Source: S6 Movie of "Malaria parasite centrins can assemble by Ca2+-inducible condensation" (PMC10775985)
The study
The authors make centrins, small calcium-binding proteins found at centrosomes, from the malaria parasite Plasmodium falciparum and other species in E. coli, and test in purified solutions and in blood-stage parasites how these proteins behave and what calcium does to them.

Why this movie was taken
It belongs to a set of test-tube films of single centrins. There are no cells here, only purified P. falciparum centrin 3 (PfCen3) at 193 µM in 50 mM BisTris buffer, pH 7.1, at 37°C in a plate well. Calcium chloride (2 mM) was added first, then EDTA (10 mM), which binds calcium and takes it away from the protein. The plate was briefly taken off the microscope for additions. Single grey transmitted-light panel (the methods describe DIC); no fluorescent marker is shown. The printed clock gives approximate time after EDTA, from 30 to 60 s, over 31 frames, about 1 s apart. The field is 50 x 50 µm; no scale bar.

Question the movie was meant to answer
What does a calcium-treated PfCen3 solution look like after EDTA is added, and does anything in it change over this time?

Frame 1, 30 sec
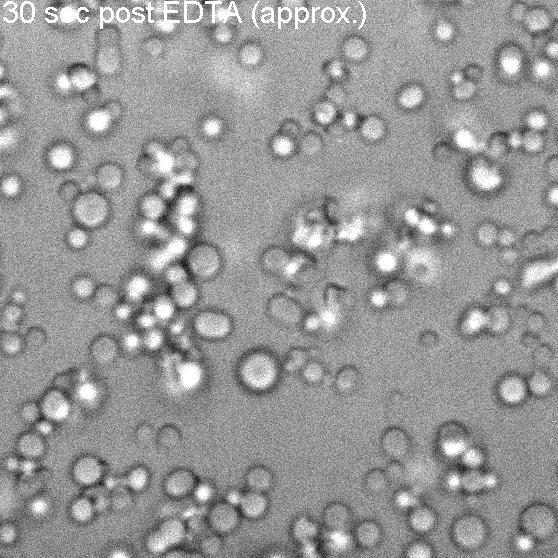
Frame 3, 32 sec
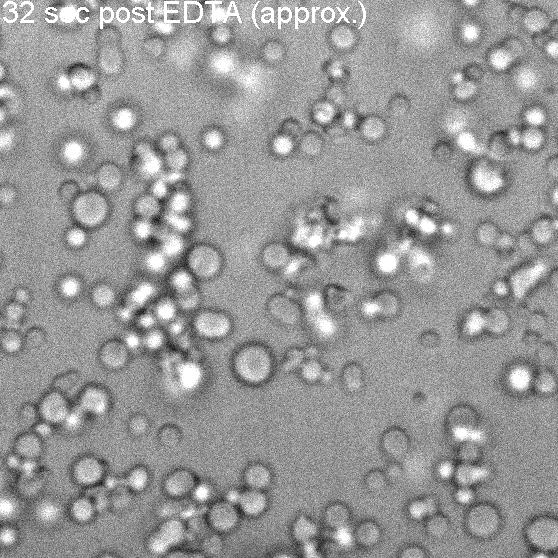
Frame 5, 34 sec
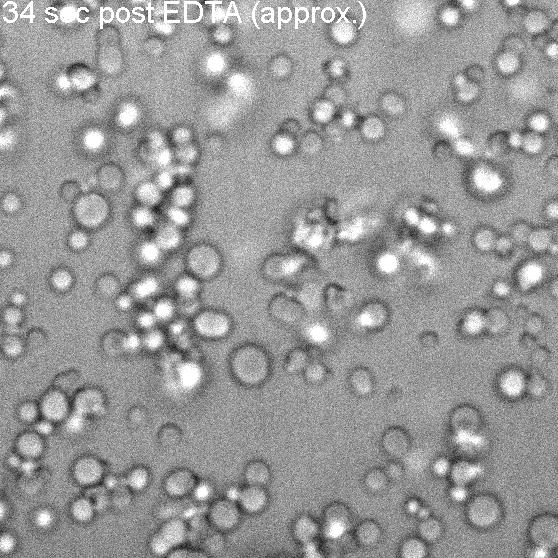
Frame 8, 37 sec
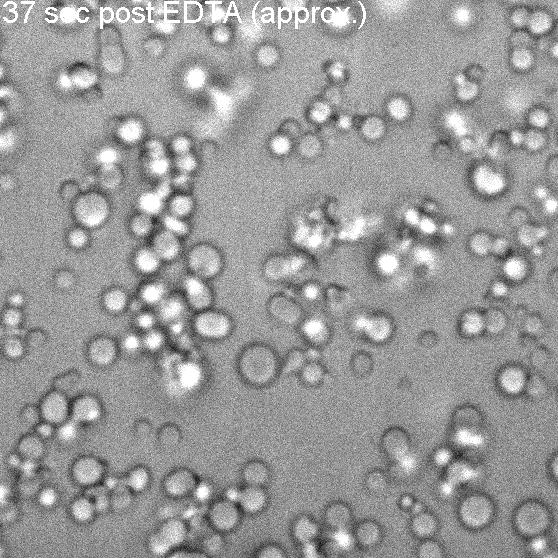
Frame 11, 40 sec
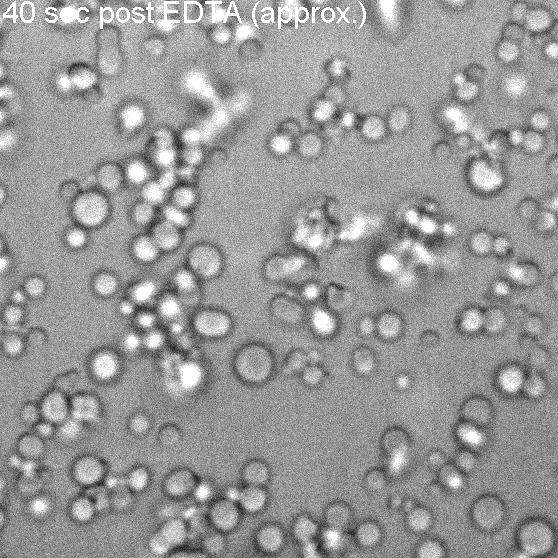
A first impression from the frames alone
PfCen3 droplets persist without measurable shrinkage 30-60 s after a fivefold EDTA excess over calcium. Seen: trackable 3-4 µm droplets keep their outlines from 30 to 60 s, and settled small ones also stay. Established: EDTA at 10 mM should hold nearly all of the 2 mM calcium once mixed. Inference: either PfCen3 contacts become calcium-independent once the dense phase forms, or calcium or protein leaves the dense phase slowly, or mixing was incomplete. Loss before 30 s cannot be excluded. If it holds with good mixing, calcium would be needed to start assembly more than to keep it.

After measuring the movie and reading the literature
Aged malaria centrin-3 droplets survive calcium removal
About ten minutes after calcium made purified malaria centrin 3 form droplets, adding a large excess of a calcium-binding chemical left many droplets in place with no visible shrinkage for at least half a minute, and the paper itself shows this and explains it as the droplets hardening with age.

What cannot be tested comes first. S6 is one film with no view of the same droplets before EDTA and no calcium indicator, and 0.4 ul of EDTA went into a 20 ul well with no mixing described. Four other movies opened give no EDTA period in the frames sampled. The film shows persistence, not its cause.

Malaria centrin 3 condenses into droplets when calcium is added. If calcium alone held them together, excess EDTA should dissolve them. From 30 to 60 s after EDTA, none of 13 well-fitted fixed droplets shrank (median scale 1.03); the same frames shrunk by 10% in software read 0.94, so that loss would show, while about 3% would not. Of 171 detections made blind to later frames, 94 still matched in place at the end, with small ones kept as often as large. The other 77 count against a field-wide claim. Among the 45 I viewed, most had moved, changed focus or been covered, and none clearly shrank away, but those that left the patch were not followed. I therefore claim persistence for settled droplets only. Drift is at most 0.3 px, and frames are distinct.

The paper's turbidity supplies the cause. EDTA at 2 min after calcium removes nearly all PfCen3 signal; at 7, 9.5 and 12 min progressively more remains, about 60% at 12 min, and it then stays flat. PfCen1 and HsCen2 clear within 1-2 min in the plate, and PfCen3 droplets at 30 uM persist at 4 min. Hardening with age is the best reading, and poor mixing or slow calcium exit is less likely. Calcium is needed to keep young droplets and becomes partly dispensable later.

Some results go against a simple story. Untagged PfCen3 keeps only about 15%. Residues also appear for PfCen2, yeast Cdc31 and centrin mixtures, one of which falls over about two minutes rather than at once. So PfCen3 is not unique, and slow loss can occur.

None of this is new. The text names S6 and reports non-coalescing droplets left after EDTA as maturation; Fig 2A prints this field and S4A the age series, repeated to reviewers. Nearest outside work is Toxoplasma centrin 1, reversible by EGTA, and Tcb2 networks that outlast the calcium pulse. The one loose end is whether the tag adds to hardening; tagged PfCen1 reverses fully even at 3 h, and the untagged droplets may simply be younger. A comparison at matched age and turbidity would decide it.

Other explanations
1. Incomplete mixing in the well (0.4 ul into 20 ul, no mixing described). For: short film, no indicator. Against: the pipette-mixed cuvette also leaves a stable residue; PfCen1 and HsCen2 under the same stated plate protocol are nearly clear at 1-2 min; PfCen3 at 30 uM still shows droplets 4 min after EDTA. About 5% as sole cause.
2. Slow exit of calcium or protein. For: a 30-s film, ~3% resolution, and the slow fall of the PfCen1+2+3 mixture. Against: 0 of 13 shrank; PfCen3 alone stays flat for about 5 min. About 10%.
3. Survivors of a large loss before 30 s. Compatible with maturation; the cuvette loses about 40% of OD at once at 12 min. Untestable in S6.
4. Tag-assisted hardening (6His). For: untagged about 0.95->0.14 (15% left) versus about 60% tagged. Against or confounding: untagged protein assembles slower and less, so is younger on average; tagged PfCen1, HsCen2, TbCenA and CrCen reverse fully, so the tag alone is not enough. About 20% that it contributes.
5. Focus or settling artefact hiding shrinkage. Against: software-shrink control. About 3%.

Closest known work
Nearest: PMC10775985 (source, opened): same movie, observation and conclusion. Left as new: only the size and count measurement.
PMC7465447 (opened): Toxoplasma TgCEN1 self-assembles with calcium and needs its N-terminus; EGTA reverses it, with no persistent fraction in the passages read.
PMC12661445 (opened): Tetrahymena Tcb2 EF-hand protein networks persist after the calcium pulse in EGTA buffer; networks, not droplets.
PMC8924231 (opened): simulated matured condensates stay arrested when interactions are weakened; no calcium.
PMC11288893 and PMC8510580 (abstracts only): FUS droplet ageing.

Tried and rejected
Rise in textured area as growth: rejected, since droplets enter focus and fixed ones barely change. Large mobile droplet falling to 0.47 um: tracking failure; it is visible to frame 31, moved. Other opened movies as EDTA controls: sampled frames all post-calcium. Treating 77 unmatched detections as dissolved: not supported in the 45 viewed, but 32 not viewed. Dimmer NTA-Atto signal after EDTA in S3A: not used, as EDTA can strip a nickel-NTA dye (established knowledge; metal not named in the passages read).

